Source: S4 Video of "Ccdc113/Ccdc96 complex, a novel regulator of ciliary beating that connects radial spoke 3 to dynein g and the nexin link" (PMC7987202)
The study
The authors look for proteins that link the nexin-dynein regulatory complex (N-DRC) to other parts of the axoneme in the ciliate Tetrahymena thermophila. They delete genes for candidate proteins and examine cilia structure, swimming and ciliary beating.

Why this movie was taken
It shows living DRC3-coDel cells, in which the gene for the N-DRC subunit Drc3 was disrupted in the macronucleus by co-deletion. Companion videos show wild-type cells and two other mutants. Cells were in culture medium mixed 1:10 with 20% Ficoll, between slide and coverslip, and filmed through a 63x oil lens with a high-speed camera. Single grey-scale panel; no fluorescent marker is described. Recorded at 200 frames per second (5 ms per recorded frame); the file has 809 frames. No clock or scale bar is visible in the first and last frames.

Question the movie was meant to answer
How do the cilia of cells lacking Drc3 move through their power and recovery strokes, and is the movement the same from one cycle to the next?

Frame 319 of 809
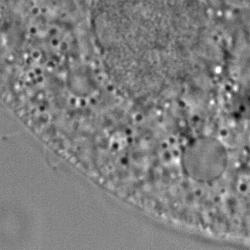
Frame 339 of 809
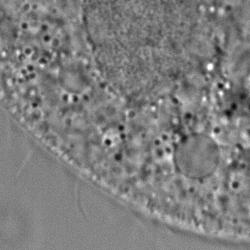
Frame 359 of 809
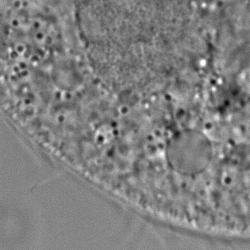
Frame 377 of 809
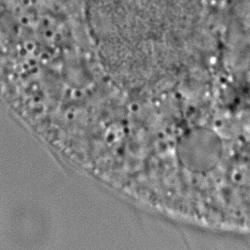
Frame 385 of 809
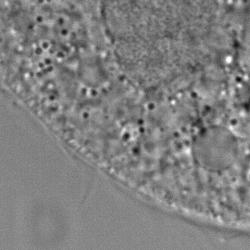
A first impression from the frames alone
Slow return swing made by raised cilia, followed by a fast reversal. Two shafts swing slowly in the direction of the cell's glide while standing well clear of the surface. One then reverses through upright and sweeps back within about 25–30 ms, against roughly 85 ms for the swing before it (if half the frames are repeats). The slow-then-fast timing fits recovery followed by power stroke, but a ciliate recovery stroke normally runs bent and close to the cortex. Inference: without Drc3 the recovery bend may start late or too weakly to lower the shaft, while the switch to the power stroke still works. A sideways swing seen at an unusual angle could give the same outline.

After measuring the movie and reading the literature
Raised cilium return without Drc3, already published
In one cell lacking Drc3, two neighbouring cilia swung slowly back while standing up from the surface and then flicked over quickly; the source paper already draws such incomplete return strokes for this mutant, and similar raised returns also occur, apparently less often, in the other strains including wild type.

What could not be tested comes first. There is no rescue movie, no depth data and only one wild-type cell, so cause is untested. Two automatic counters missed the very returns in question, so event counts are by eye.

Tetrahymena cilia normally make a straight power stroke perpendicular to the surface and a bent recovery along it. The first reader saw two shafts in a Drc3-deficient cell return slowly while raised, one then reversing fast.

The event is real in 2 of 2 cilia. With the glide removed and the cortex straightened, the right shaft goes from about 20 to about 105 degrees over frames 325-359, 85 ms, then sweeps back through upright in 25-30 ms. No repeated frames remain there. Two corrections: the left cilium reverses too, and the right shaft begins low and still carries a trailing distal bend when its base is upright. That is a recovery bend that has not finished travelling, near the reader's "late or too weak" bend.

The comparison between strains is weaker. At 22 px above the cortex, the share of motion in the minor direction is 0.03 in wild type, 0.33 in DRC3 clip 2 and 0.14 in clip 4. But at 12 and 18 px wild type equals DRC3 clip 2, and two CCDC113 clips (0.18, 0.13) match DRC3 clip 4. Raised Vs are seen in 2 of 4 DRC3 clips (none in clip 1, clip 3 unreadable), 1 of 3 CCDC113 and 1 of 3 CCDC96 clips measured. Wild type has at least one hooked raised return in about 26 beats. So the event is not specific to Drc3.

An incomplete recovery with delayed bend travel is the best explanation for these two cilia (about 75%). A sideways sweep seen tilted (about 15%) or an occasional irregular beat (about 8%) remain.

The source paper already has it. Fig 3I draws DRC3-coDel recovery positions rising with the distal part bent, one still bending while lifting; Fig 3K, 3L and S6 show the reduced fan, and the span here, about 85 degrees, is near the plotted mean of about 82. The text gives the delayed curvature shift for CCDC113-KO, calls DRC3-coDel often similar, and reports variation between cycles. Related defects are known for FAP43, DYH6 and DYH7, CFAP91 and RSP3B; slow recovery and fast power stroke are normal. What is left is one pair of stroke durations.

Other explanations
1. Sideways recovery sweep seen tilted (~15% as main cause). Wild-type recovery is parallel to the surface in a different plane from the power stroke (PMC6208767), so orientation can change the outline. Against: shaft and tip are visible in the same profile through both phases, tip 33-42 px above the cortex. Not excluded: one focal plane.
2. Occasional irregular beat of any strain, from collision, Ficoll or contact with glass (~8%). For: wild type shows at least one raised hooked return in ~26 beats, and other mutants show raised Vs. Against: the wild-type one is shorter and hooked; here two neighbours do it.
3. Repeated frames, drift or view shift (<2%): no repeats remain, cell registered, event ends before 373.
4. Beat direction reversed, the slow swing being the power stroke (<3%): the slow phase is bent and moves with the glide, the fast phase is straight and opposes it.

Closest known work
Nearest, opened: PMC7987202 (source): same mutant, same movie, same raised incomplete recovery. Left as new: one pair of stroke durations (85 ms and 25-30 ms) in one cilium.
PMC6208767 (opened by passages): FAP43 knockouts beat through about half the extent, cilia more perpendicular to the surface at start and end of each beat; DYH6 and DYH7 knockouts have incomplete power and recovery strokes. Same kind, other genes.
PMC9776847 (opened by passages): CFAP91-KO cilia struggle to start the recovery bend. Other gene.
PMC12399478 (opened by passages): RSP3B-KO cilia still bend distally in the power stroke and vary between beats. Other gene.
PMC12517402 (opened by passages): wild-type Tetrahymena tips in 3D, fast stroke away from the surface, slow stroke close to it; explains the slow-fast timing; no mutant.
PMC10504270, PMC9832115: search openings only, not opened.

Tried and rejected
Gain-2 views saturated the background. Structure-tensor track counter and oriented-line counter: both failed the positive control, finding 0 of the 2 visible returns in DRC3 clip 2, so their zeros mean nothing; only flagged tracks are mentioned. Shuffled controls gave 0, so the line counter is insensitive rather than noisy. Minor-direction fraction: separates wild type from DRC3 clips 2 and 4 at 22 and 30 px, not at 12 or 18 px; DRC3 clip 3 (0.48) dropped for poor registration. Autocorrelation period unstable in mutants; wild type ~23 frames, ~8.7 Hz, among several lags. CCDC113 clip 1 not measured. Dropped: "wild type never shows raised returns", and the description of CCDC96 as simply one-way, since clip 3 has a V.

